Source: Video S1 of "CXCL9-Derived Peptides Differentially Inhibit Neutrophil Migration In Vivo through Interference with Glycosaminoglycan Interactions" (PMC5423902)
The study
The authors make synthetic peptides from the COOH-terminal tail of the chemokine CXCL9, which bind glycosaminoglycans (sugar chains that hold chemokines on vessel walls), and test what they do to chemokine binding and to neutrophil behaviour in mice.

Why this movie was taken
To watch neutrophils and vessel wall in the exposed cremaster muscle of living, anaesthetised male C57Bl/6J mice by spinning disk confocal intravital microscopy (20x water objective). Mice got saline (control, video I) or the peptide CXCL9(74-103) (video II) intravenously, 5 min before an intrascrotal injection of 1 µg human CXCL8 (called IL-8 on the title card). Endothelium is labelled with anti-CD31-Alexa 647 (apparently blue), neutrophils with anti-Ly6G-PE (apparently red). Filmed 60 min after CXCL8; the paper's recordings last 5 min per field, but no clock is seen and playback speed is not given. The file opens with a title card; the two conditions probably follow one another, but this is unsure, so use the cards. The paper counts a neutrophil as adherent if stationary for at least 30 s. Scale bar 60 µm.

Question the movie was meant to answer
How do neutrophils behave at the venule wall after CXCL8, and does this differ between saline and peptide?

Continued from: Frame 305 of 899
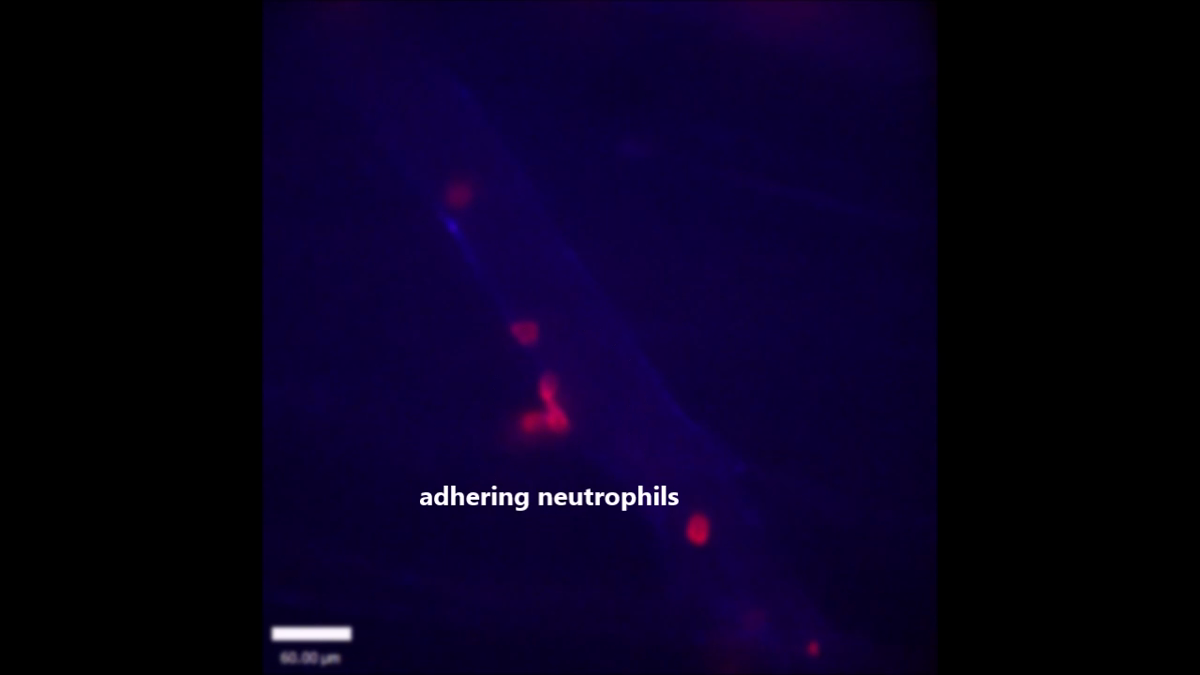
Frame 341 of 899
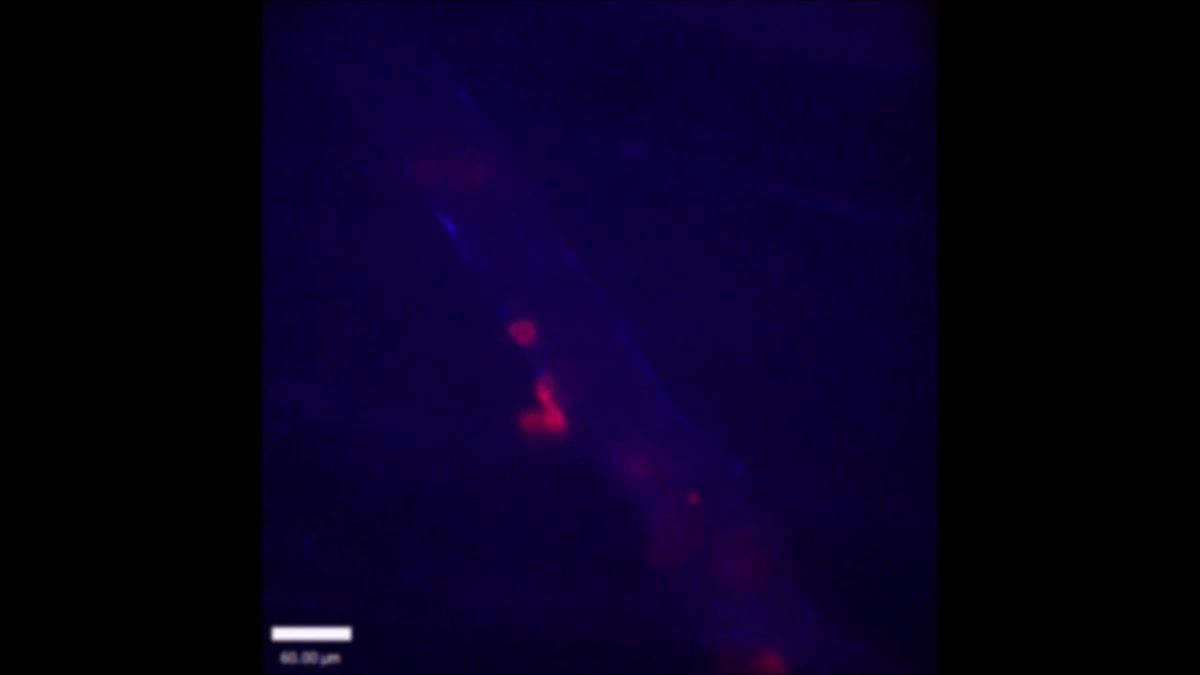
The control endothelium still holds the same four neutrophils without capturing two others that roll past them. One is the blurred neutrophil that came from outside the CD31 outline: it passes behind the cluster, sharpens on the luminal side, moves along the pair to touch the angular cell and continues downstream. A second neutrophil taking this path into the lumen makes a side vessel opening beside the cluster more likely. The other is the round neutrophil from upstream, which passes the cluster in steps of about 15–40 µm and catches up at the angular cell. Both then go on together past the bright CD31 stretch, fading as they leave focus. Touching an arrested cell therefore did not stop them, suggesting that selectin bonds gave way before enough chemokine signal reached their integrins. The round cell's elongation was transient, which favours rotation or motion during exposure over sustained stretching.

Farther upstream, the small Ly6G-labelled body, about 8 µm across against 19 µm for the neutrophils, moves in steps of up to 20–30 µm and then slows to a few µm. It may be gathering adhesive bonds, but could be a cell fragment or be drifting in slower flow. Ly6G signal also persists at the upstream edge of view, possibly another held cell. Neither yet counts as arrest, and the cluster shows no crossing.

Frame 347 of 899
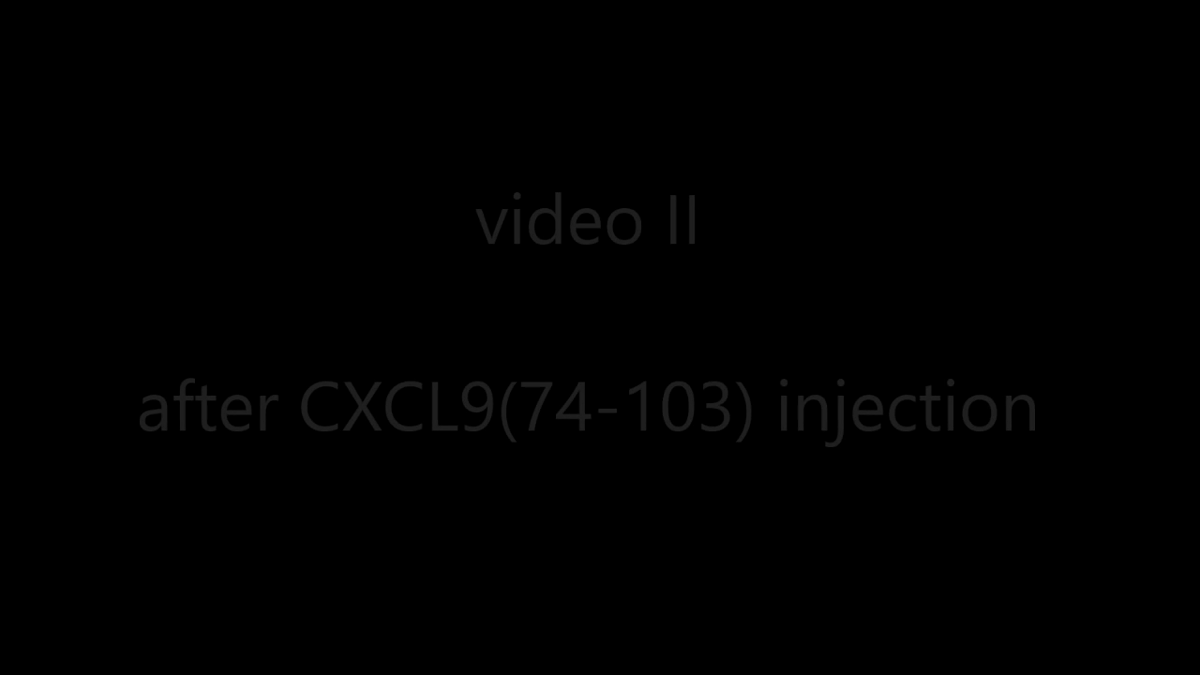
The control venule leaves view with its four neutrophils still held, including the one seen to stop after arriving from outside the main vessel; none of the cells rolling along the main vessel was captured. The next venule belongs to a mouse given CXCL9(74-103), as the new card states, but none of its cells or endothelium is visible yet.

In this mouse the peptide was in the blood before CXCL8 was injected, so it had a chance to occupy endothelial heparan sulphate first. If it mainly prevents CXCL8 display, neutrophils should still roll, because P-selectin binds PSGL-1 on the neutrophil without needing chemokine, but fewer should arrest. If rolling cells are scarce too, lower neutrophil delivery or an effect on selectin-dependent capture would also have to be considered. Vessel width and flow matter as well: faster shear alone could reduce attachment. One field per treatment can illustrate a difference between the mice, but cannot establish it.

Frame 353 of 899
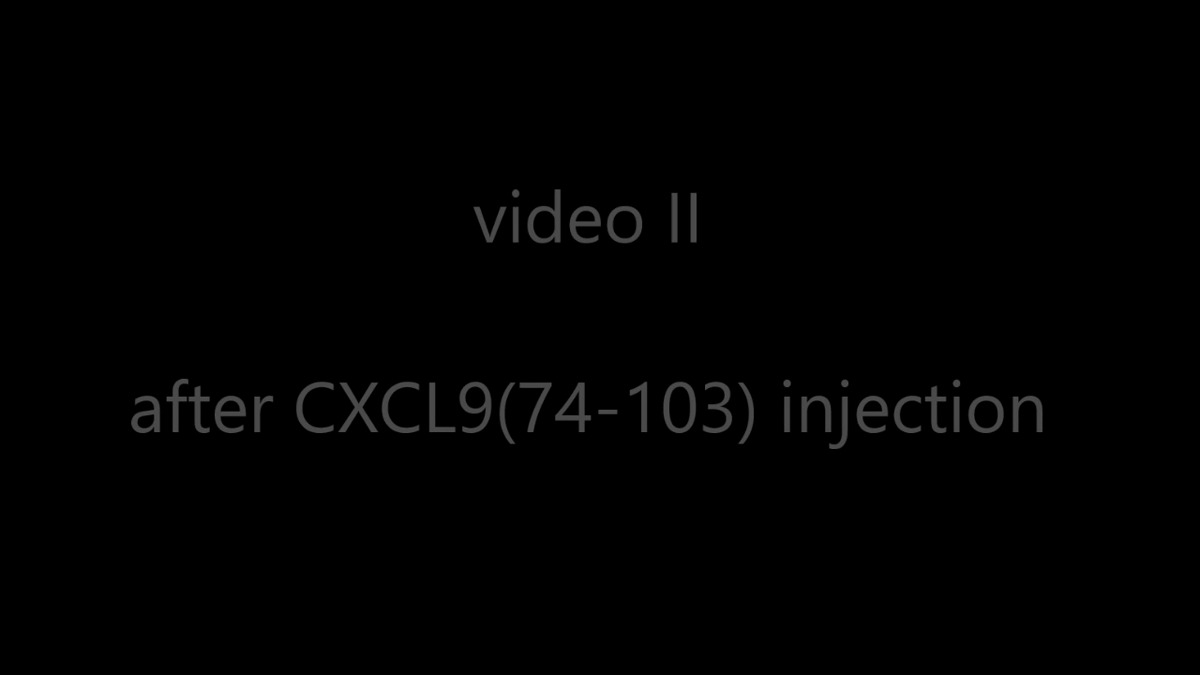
The peptide-treated venule is still hidden behind its title card, so its neutrophils and endothelium add no evidence yet, and the control remains the only tissue seen.

Timing affects what the peptide could be doing here. It entered the blood about 65 min before filming, and short peptides are generally cleared from plasma quickly. Any effect still present would therefore probably come from peptide retained on glycosaminoglycans, or from CXCL8 having been kept off the wall early on. CXCL8 also came from the tissue side. In other work, endothelial cells carry it across to the luminal surface with the help of heparan sulphate, so the peptide might limit that transport as well as luminal display. Fewer arrested neutrophils would fit either route, and these labels could not tell them apart.

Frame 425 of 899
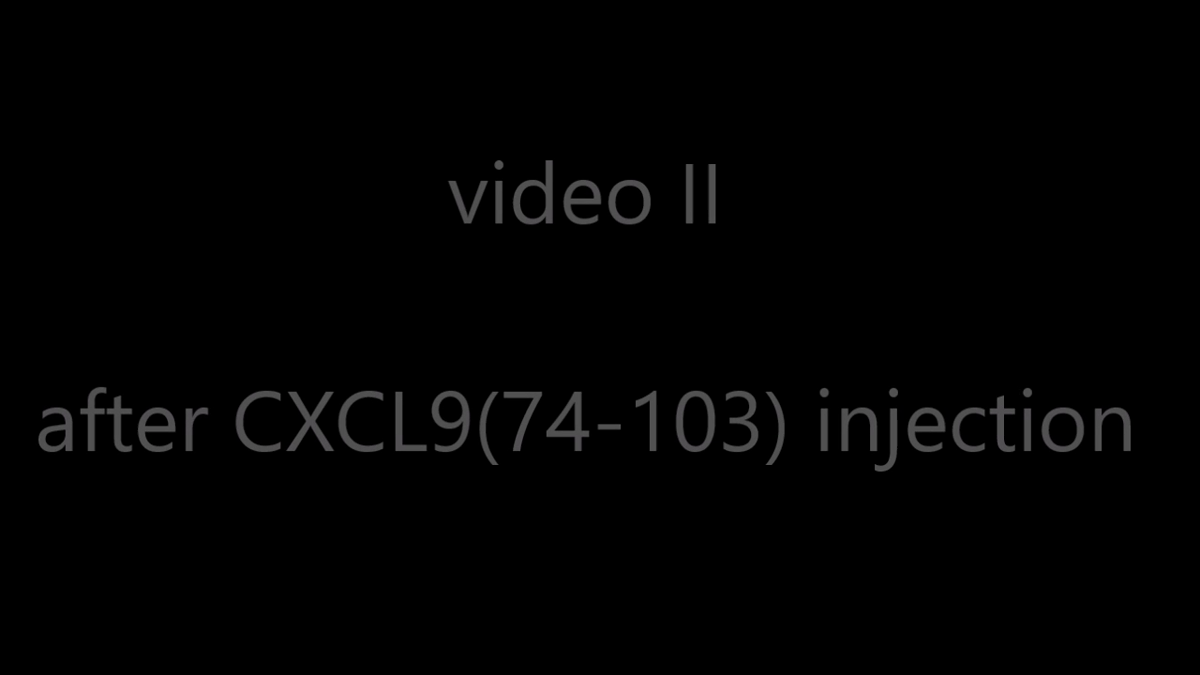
The peptide-treated venule has still not appeared; its card has come up and is now fading, so no neutrophil or endothelial cell in this mouse has been seen and the control remains the only evidence.

When the tissue follows, the most useful comparison will be what becomes of neutrophils that reach the wall, because that depends less on how many the blood delivers. In the control, four cells were held, only one of them seen to stop, while many others passed, so even there most passing cells were not captured. Seeing no new arrest under peptide would therefore not by itself indicate inhibition; a wall lacking held cells while neutrophils continue to roll would be more telling. Held cells could also remain: a peptide that competes for glycosaminoglycans would probably reduce CXCL8 display rather than abolish it, and mouse chemokines made in the exposed muscle could activate integrins as well.

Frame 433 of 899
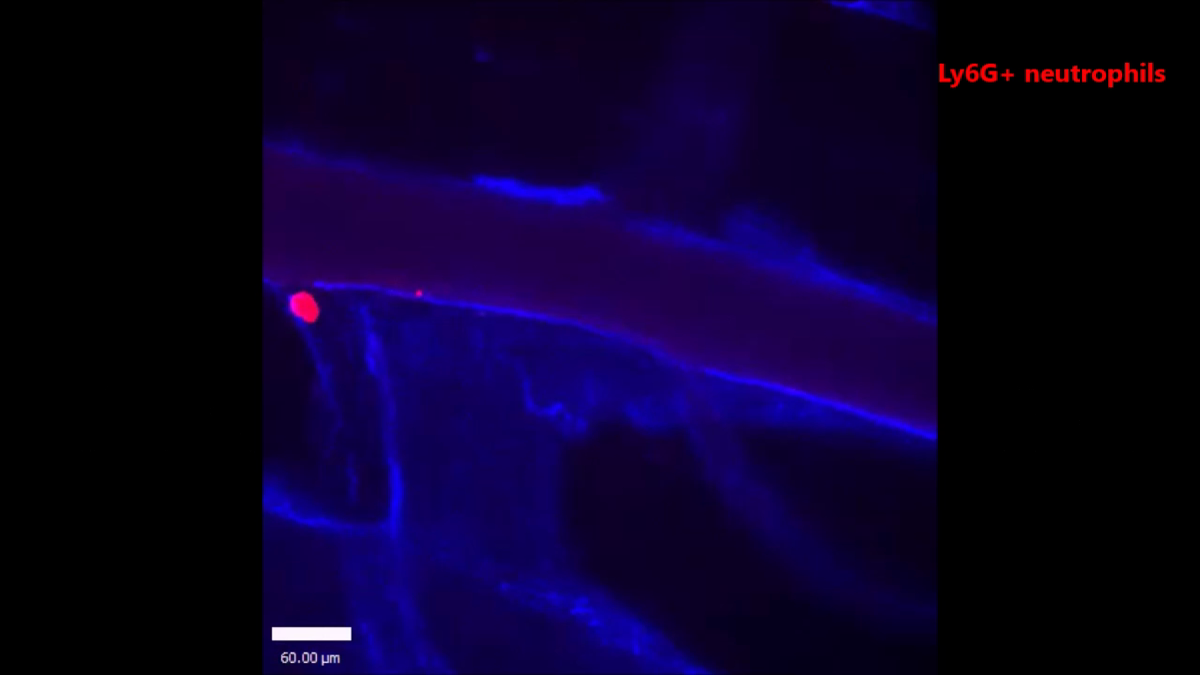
The peptide-treated venule is now in view, and an hour after CXCL8 the wall of its main vessel is almost bare of neutrophils, in contrast to the short row in the control's opening view. The only large Ly6G-labelled body sits at a gap in the CD31 outline where a small side branch seems to join, so it may be lodged in the branch mouth rather than adherent to the venule wall. It measures about 25 by 19 µm, little more than the 19 µm of the round neutrophils in the control, so it could be one slightly elongated cell or two overlapping ones. A Ly6G-labelled speck of about 4 µm on the same wall is probably a cell fragment or the tip of an out-of-focus cell.

Sparse attachment would fit peptide limiting CXCL8 display, but this vessel is also wider, roughly 90 µm, and its flow is unknown. Diffuse signal in the lumen probably comes from unbound antibody in plasma. Rolling and arrest cannot yet be judged.

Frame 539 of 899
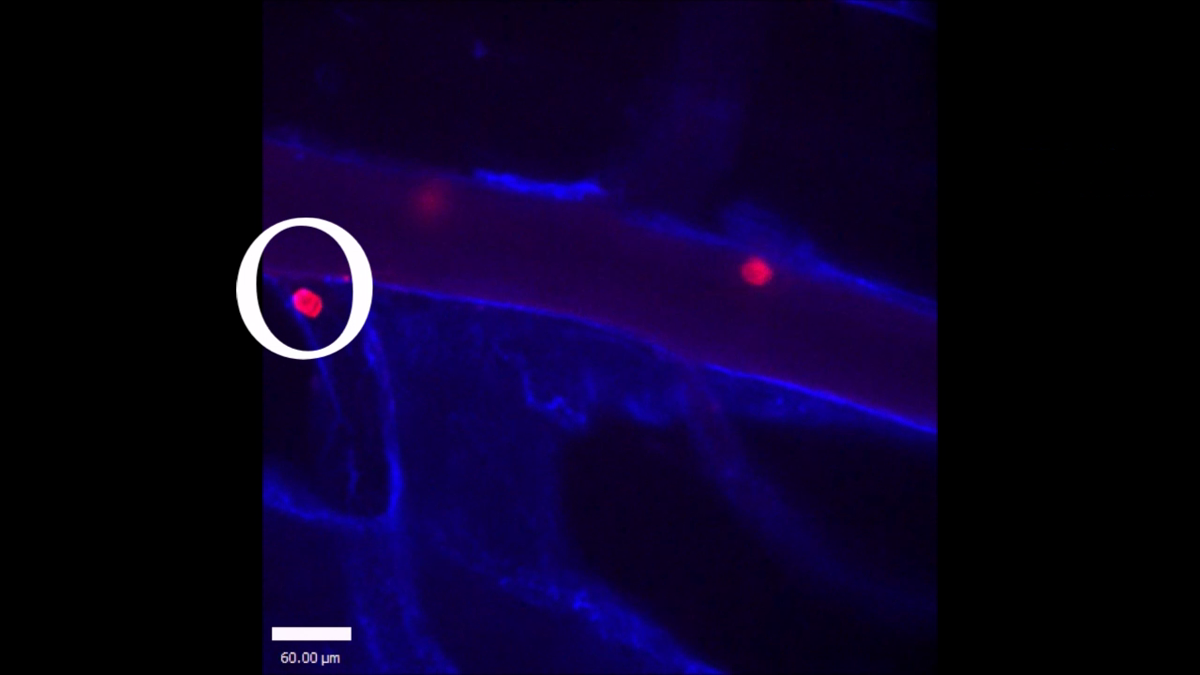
In the peptide-treated mouse, neutrophils still reach and roll along the venule wall, but none stops here. One round Ly6G-labelled cell follows the branch-side wall for nearly 500 µm in uneven steps, mostly 20–45 µm, slows to about 15 µm beside the held cell at the branch mouth and is then gone. Another Ly6G-labelled body is drawn into a streak of some 350 µm within one image, presumably carried freely by the blood. The round cell therefore moves far more slowly than the flow, as expected for selectin-dependent rolling. A blurred neutrophil follows in the same direction nearer the opposite wall, with another behind it. Rolling is thus probably preserved, which fits reduced CXCL8 display leaving integrins inactive, although low capture in one field has other possible causes.

The ringed cell keeps its place, so some holding persists, by adhesion or by lodging. Passing cells are about 20 µm across, close to its own size, so its size alone does not call for two cells. The speck is not a fixed cell tip: it moves about 55 µm downstream, quickly at first and then creeping, probably a fragment making and breaking bonds with endothelium. A second small fragment reaches the branch mouth and is swept away.

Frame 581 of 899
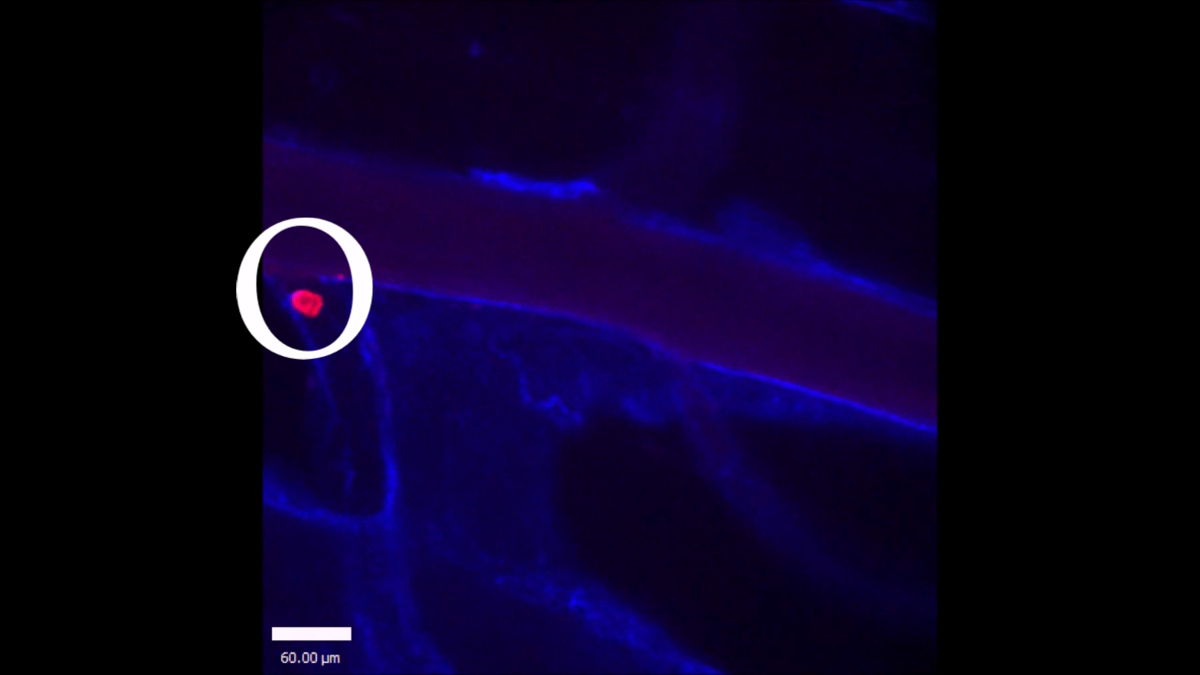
In the peptide-treated mouse, the venule lets every passing neutrophil go, so the wall of the main vessel is bare again at the end of the interval. One Ly6G-labelled cell runs along the wall opposite the branch; its steps between successive images shorten from more than 100 µm to about 17–45 µm, and it leaves without stopping. It probably gained selectin bonds and changed from fast skipping to rolling, or met slower flow, but never gripped.

Behind it, about three neutrophils travel in a loose group across mid-lumen and pass close to the branch mouth. Their changing arrangement argues against a rigid aggregate; they may be rolling on the vessel face above or below focus, or drifting off the wall. Their uneven steps, from about 30 to 85 µm, fit intermittent tethering. Delivery thus continues without observed capture, consistent with weak integrin activation, although fast flow could do the same.

Only the ringed cell is held. The speck now stays beside the branch mouth, so its earlier travel has ended, probably through attachment there.

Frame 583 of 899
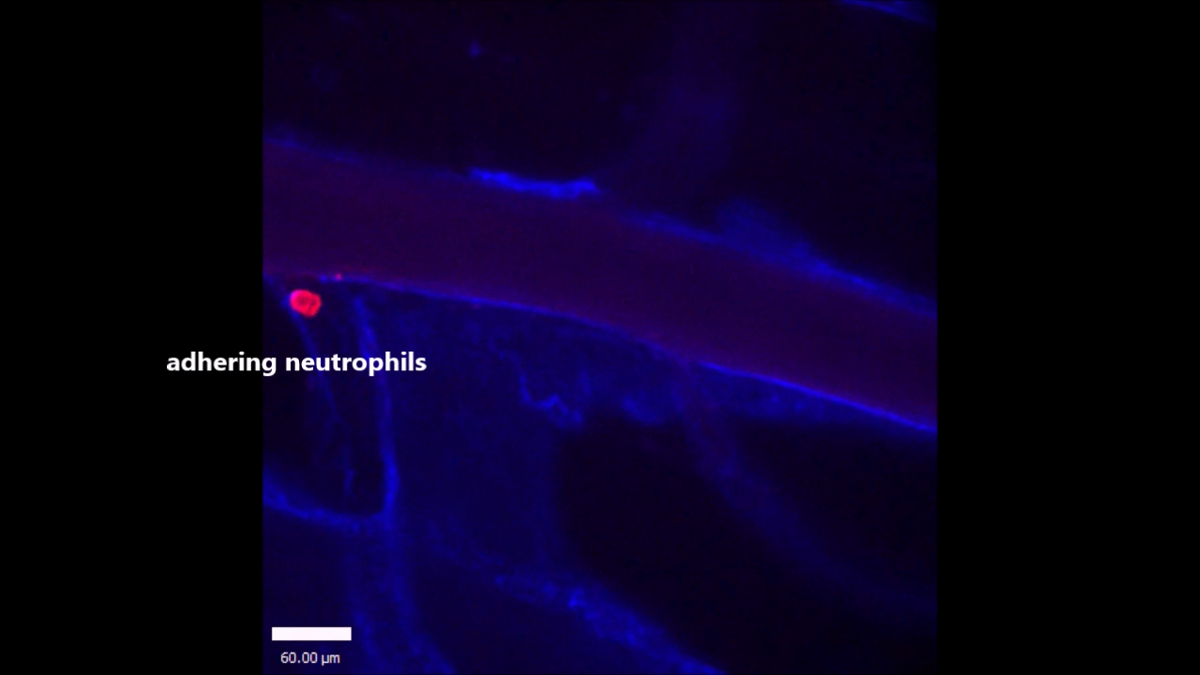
In the peptide-treated mouse, the neutrophil at the branch mouth stays held and the main wall stays bare, with no neutrophil passing in this very short interval. The authors' new label counts this site as adhesion, although only one obvious cell is there. If the two CD31-labelled lines below it are the branch walls, the cell rests against one of them and leaves most of the mouth open, so adhesion now seems more likely than the mechanical lodging I raised earlier. Some integrin activation therefore probably persists under peptide, perhaps helped by gentler flow at the branch.

The Ly6G-labelled cell has a bright rim and darker patches inside, as expected for a surface protein around an unlabelled interior. It is about as wide as the neutrophils that passed it, so a single cell remains plausible, but two overlapping ones cannot be excluded. The speck shifts only slightly along with the cell, which supports its attachment to the wall.

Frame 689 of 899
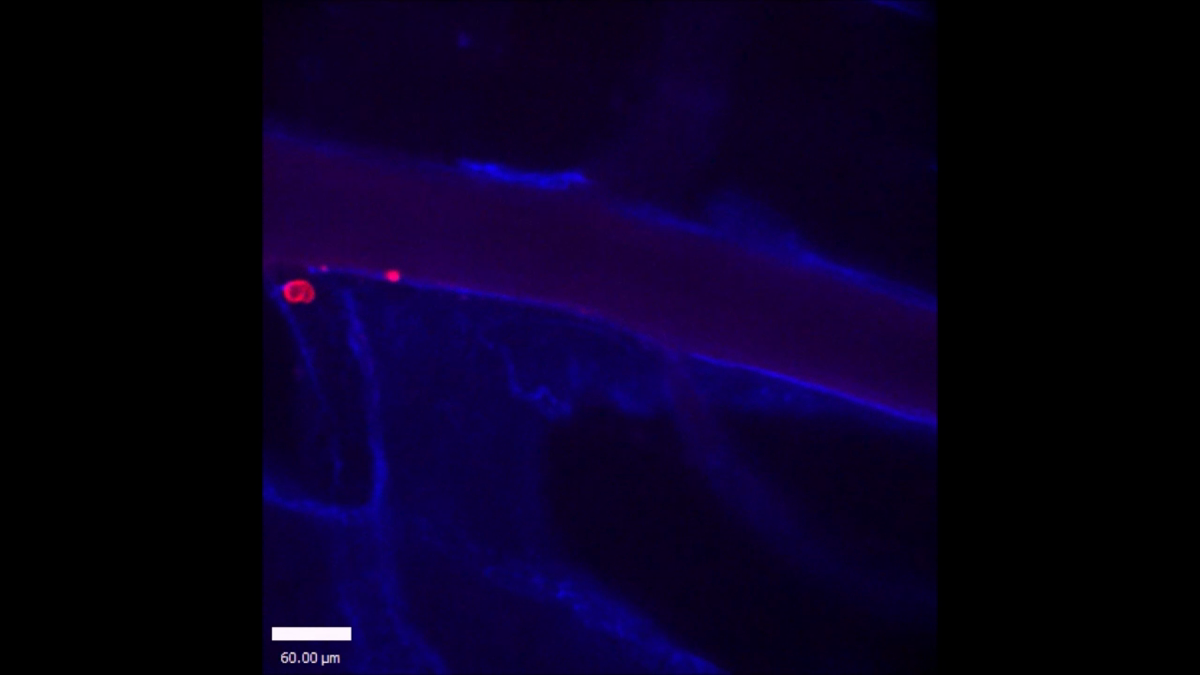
In the peptide-treated mouse, small Ly6G-labelled material and neutrophils keep passing without arrest, while the held cell at the branch mouth seems to be actively adherent. After a stretch with no traffic, a compact Ly6G-labelled body runs along the branch-side wall toward the branch. Its steps between images are strikingly uneven, from about 3 to 68 µm, as expected when adhesive bonds form and break. At about 8 µm across it is less than half as wide as the passing neutrophils, so it may be a fragment or another small Ly6G-bearing particle. A blurred neutrophil also crosses mid-lumen, and a bright one advances about 100 µm and is then drawn into a streak of some 180 µm, apparently swept away by the blood. The stop-and-go body therefore lags well behind the flow.

The held cell changes from rounded to a two-lobed outline and, with tissue shift allowed for, moves about 4 µm against the direction of the passing cells and closer to the nearby speck, which keeps its place on the wall. Slow crawling with integrin-supported reshaping would explain this, although a focus change could alter the outline. The two lobes could be one spread neutrophil or two touching ones.

